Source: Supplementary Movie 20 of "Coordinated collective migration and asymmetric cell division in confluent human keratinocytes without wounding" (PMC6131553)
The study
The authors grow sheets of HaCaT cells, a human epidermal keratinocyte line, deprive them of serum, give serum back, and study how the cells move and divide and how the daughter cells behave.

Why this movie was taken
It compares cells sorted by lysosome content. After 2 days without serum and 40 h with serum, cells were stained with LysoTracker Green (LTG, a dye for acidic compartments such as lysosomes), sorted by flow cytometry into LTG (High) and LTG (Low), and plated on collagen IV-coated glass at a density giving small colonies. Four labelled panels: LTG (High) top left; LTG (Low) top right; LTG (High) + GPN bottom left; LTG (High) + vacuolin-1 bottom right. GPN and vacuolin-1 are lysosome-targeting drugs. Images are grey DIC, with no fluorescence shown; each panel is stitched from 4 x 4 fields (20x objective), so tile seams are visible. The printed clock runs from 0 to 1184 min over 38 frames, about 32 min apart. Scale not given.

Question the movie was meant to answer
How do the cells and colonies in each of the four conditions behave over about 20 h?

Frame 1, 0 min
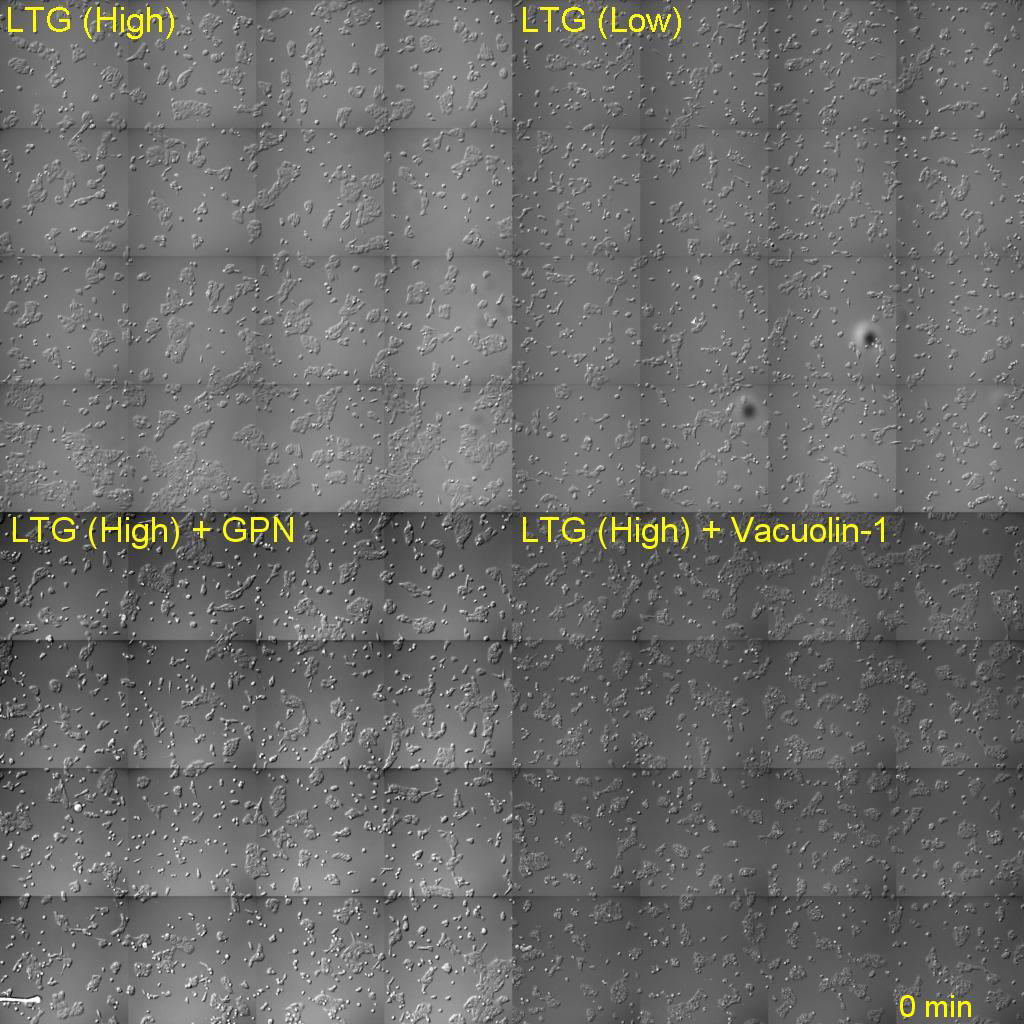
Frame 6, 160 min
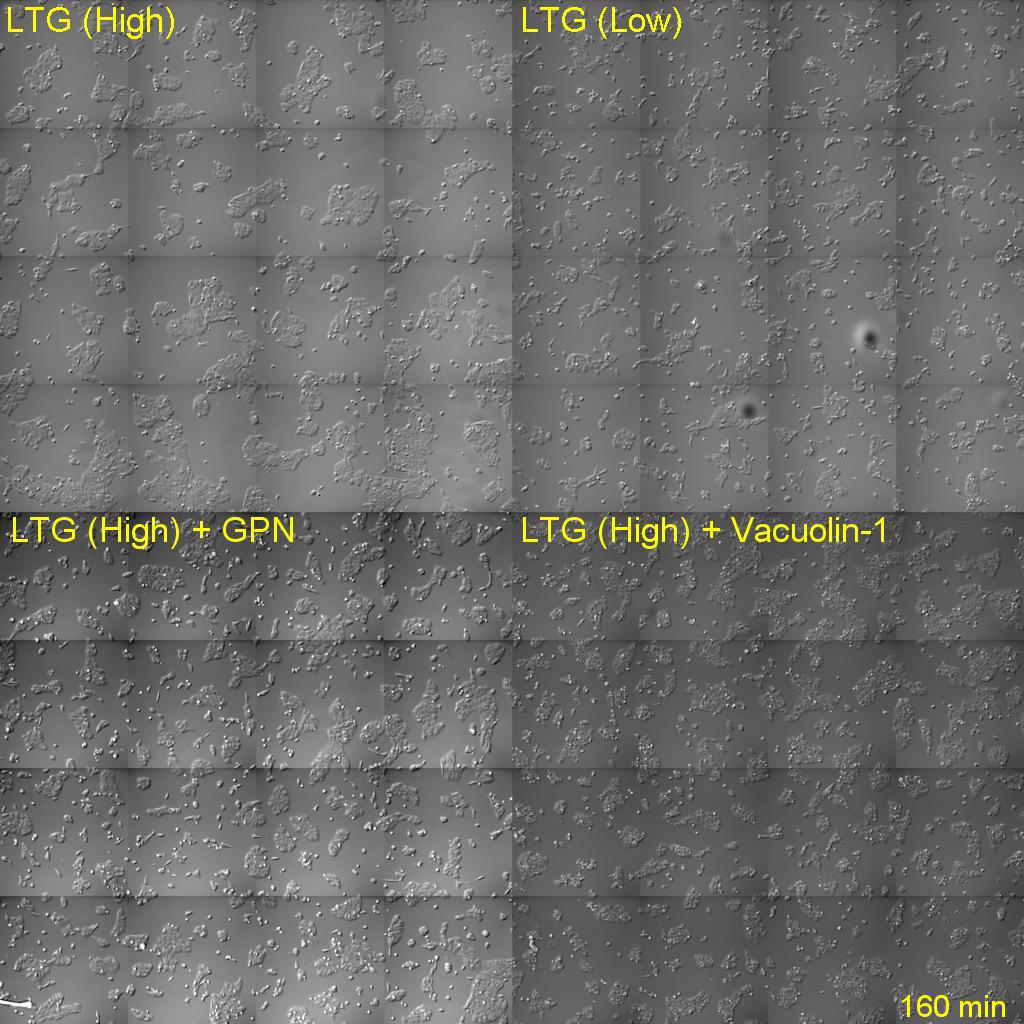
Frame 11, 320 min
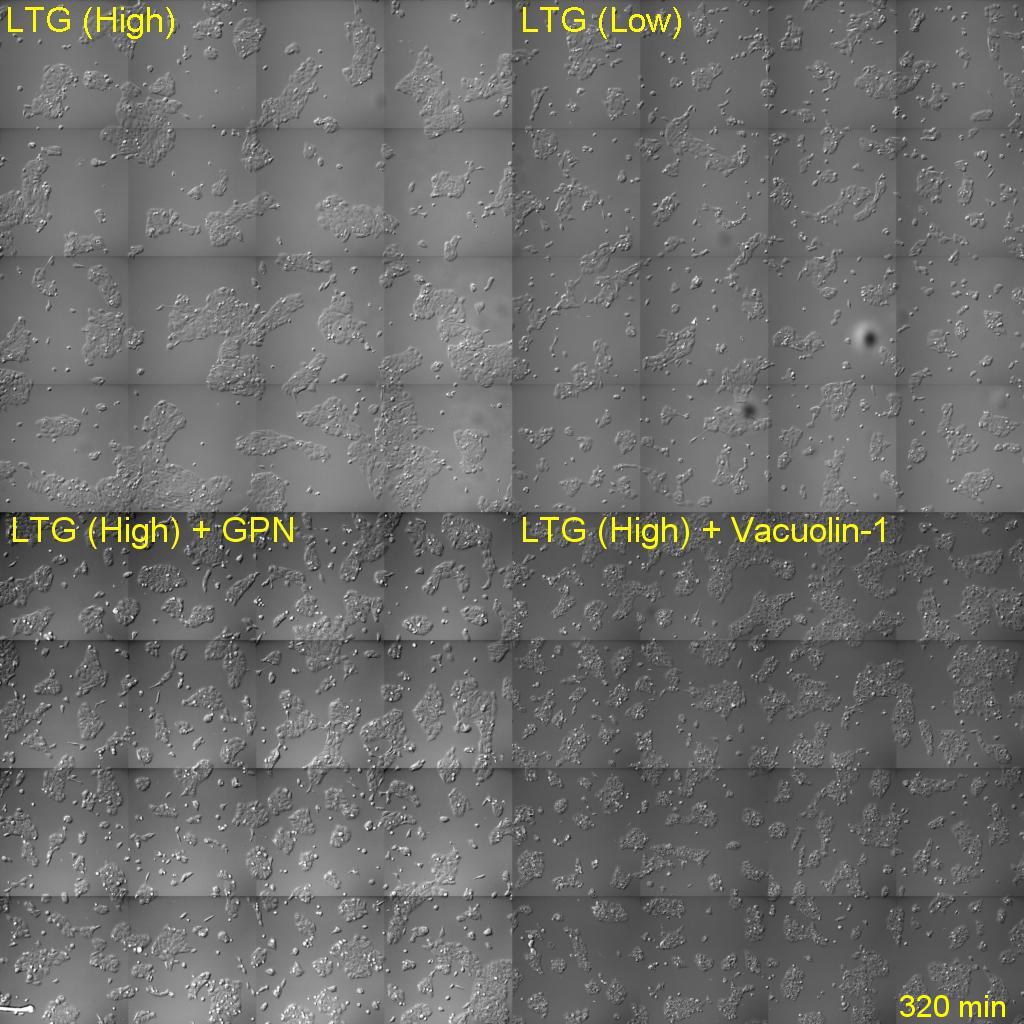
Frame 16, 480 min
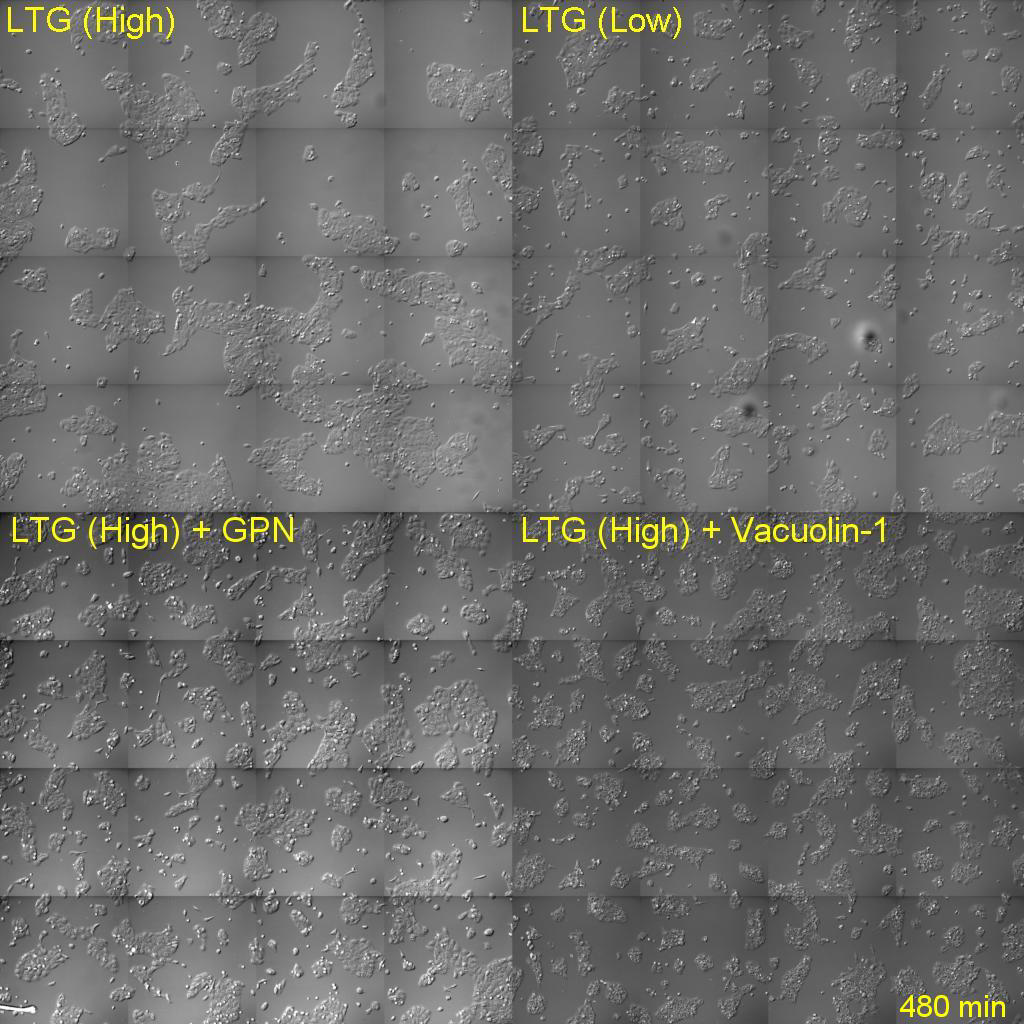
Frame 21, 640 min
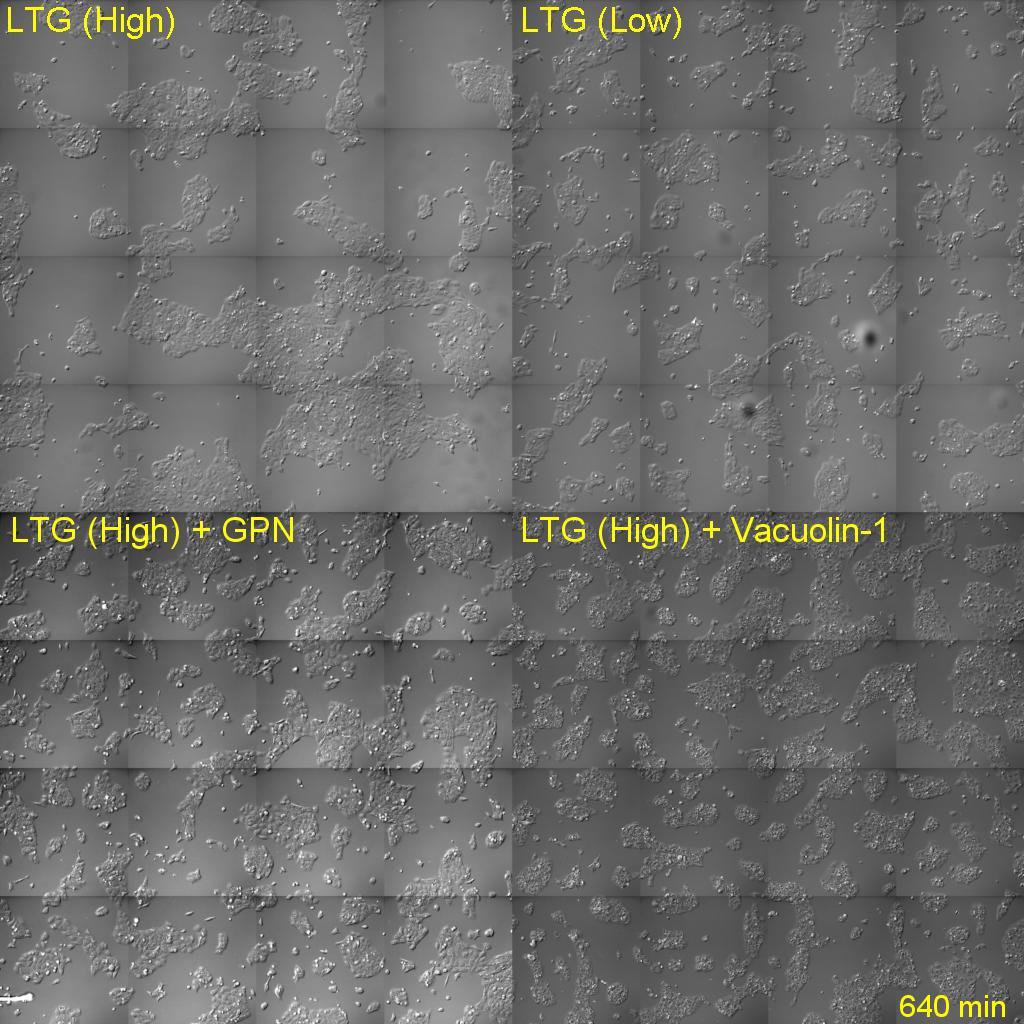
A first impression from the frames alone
LTG (High) colonies coarsen like a dewetting film: ground is vacated while total cover stays constant. Seen: many small islands become a few large masses with wide, clean collagen between them. My notes estimate that about half the initially occupied ground is abandoned while total cover ends near its starting value. HaCaT cells normally roughly double in about a day, so constant cover over 20 h is unexpected unless cells pack more tightly, divide little or are lost. Inference: cell-cell cohesion and contractility overcome spreading on collagen IV, as in active dewetting of epithelia, and this happens without a wound or a confluent start.

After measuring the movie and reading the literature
Lysosome-rich skin cell islands glide and merge
In one filmed field, small islands of lysosome-rich skin cells glide over the dish and fuse into a few large masses, leaving wide bare gaps; we found no measurable shrinking of the islands, so comparing this to a drying film is not supported, though slow shrinking cannot be excluded.

What cannot be tested here comes first: there is one field per condition, no nuclei, no height and no myosin or adhesion perturbation, so cause is open. My one model test of random encounters fell short of the data.

What is seen: in 1 of 1 LTG (High) field, small islands become a few large masses with wide bare collagen. The gap chord grows 2.8-fold and the largest empty radius about fourfold; Low grows 1.6-fold and 1.5-fold, and the two drug panels hardly open gaps. Masses grow in all 4 panels, so what stands out in High is the emptied ground.

The numbers that suggested dewetting carry less weight. About 55% of the first cover is bare at the end, but 59% would be if the two layouts were unrelated. Cover dips, then ends 9-24% up. It rises 45-68% in the drugged siblings, but High's masses are so large that one field samples about a dozen patches, and its quadrants disagree in sign. Whether High cells pack tighter, are lost, or were sampled unluckily is unknown.

Dewetting predicts that tissue pulls in on itself. In 457 frame-to-frame steps of unmerged High islands, area does not change measurably. Edges advance and retreat almost equally, and divergence inside High masses is small with changing sign. The intervals still allow a loss of several percent per hour, so slow contraction is unproven, not excluded. Islands are seen to glide, turn, bridge and fuse, and High islands move fastest, Low next, drugs slowest. I therefore favour fusion of moving islands. The match between speed and gap opening rests on four panels; cell chord does not follow it.

Against the simplest version, wandering and sticking: the simulation with the paper's speeds gave a cell chord of 56 px in place of 135, although it responded poorly to motility. High islands also head slightly toward neighbours (mean cosine 0.092, 417 steps). Attraction or correlated flow may contribute. Low shows negative divergence I cannot explain, from few samples early on.

The source paper (Fig. 7 viewed; text) already reports persistent, directional movement of LTG (High) colonies and its loss with both drugs in four experiments. It does not, in what I read, describe merging, gaps or cover. The nearest opened process is cancer clusters coalescing in 3D (PMC10483614; PMC4607978). What is left as new is a measured two-dimensional example in keratinocytes, largely expected from the reported motility. Nuclear tracking across several fields, with myosin inhibition, would settle the rest.

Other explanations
Active dewetting by contractility (about 10%). For: gaps widen, cover grows slowly, two of three High area rates are negative, early retreat slightly exceeds advance, and mid-movie divergence is negative (-2.3 %/h). Against: no area rate differs from zero in 457 island-steps, later edges advance net, and the start is scattered islands, not a film. A loss of up to 3.7 %/h early and 7.3 %/h late lies inside the intervals, so slow contraction is not excluded. Low, where dewetting was not proposed, has more negative divergence (-9.5, n 26; -2.5; -1.7 %/h). Texture contrast falls (7.9 to 5.9), fitting flattening, but also in Low and GPN. Height, tension and myosin untested.
Attraction or correlated flow (about 15% as main driver). For: in 417 High island-steps mean cosine toward the nearest neighbour is 0.092 [0.028, 0.157]; in 220, toward local mass, 0.142 [0.048, 0.232]. Low: 0.043 [-0.002, 0.088] and 0.068 [0.006, 0.131]. GPN and vacuolin: -0.002, -0.019 and 0.067, 0.048, all spanning zero. Against: small, steps of the same island treated as independent, intervals of High and drugs overlap for local mass.
Cells leaving or lost. High border velocities are mostly inward or near zero (top -0.22 to -0.70, others -0.18 to +0.03 um/min), so emigration is not shown. Detachment untested.
Low division. Paper: cycle 20.8 v 20.5 h in clonal culture; not counted here.

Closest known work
PMC6131553 (source, opened): the same movie; reports colony motility and its loss with both drugs. Not there in what I read: coarsening, gap growth, cover.
PMC10483614 (opened, passages), nearest in process: cancer cell clusters in 3D coalesce by directional migration without proliferation, needing myosin II; a soluble attractant is proposed. Differs in cells, 3D matrix, days to weeks.
PMC4607978 (opened, passages): tumour clusters in 3D gel move and coalesce, argued to be chemotactic since aggregation rate does not depend on density.
PMC9371707 (opened, word search only): HaCaT sheets leaving quiescence; no match for colony, dewetting, cluster, rupture or retraction.
PMC11908352, PMC12442610 (abstract openings only): active wetting of epithelial or tumour tissue.
Left as new: measured gap growth in a two-dimensional field of sorted HaCaT islands, one field. Ten searches of titles and abstracts returned no such report, which is weak evidence of absence.

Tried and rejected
Loose texture segmentation: merged small islands at frame 1, rejected on overlay. Fixed threshold: over-includes early, under-includes late; replaced by contrast-scaled threshold. A check returned nothing. First velocity map had few good matches; replaced by a check (73-87% of windows pass, against 13-21% in a time-shuffled null). Simulation: insensitive, and short of the observed High masses. Divergence uses overlapping neighbourhoods and has no interval. Nuclear number, area per cell and height: not resolved at about 5 um/px, not measured. Gap growth exponent (0.71 in High): assumes 7 h since plating, spans under one decade, not interpreted. The pixel scale was inferred from 20x tiles, not printed on the movie.

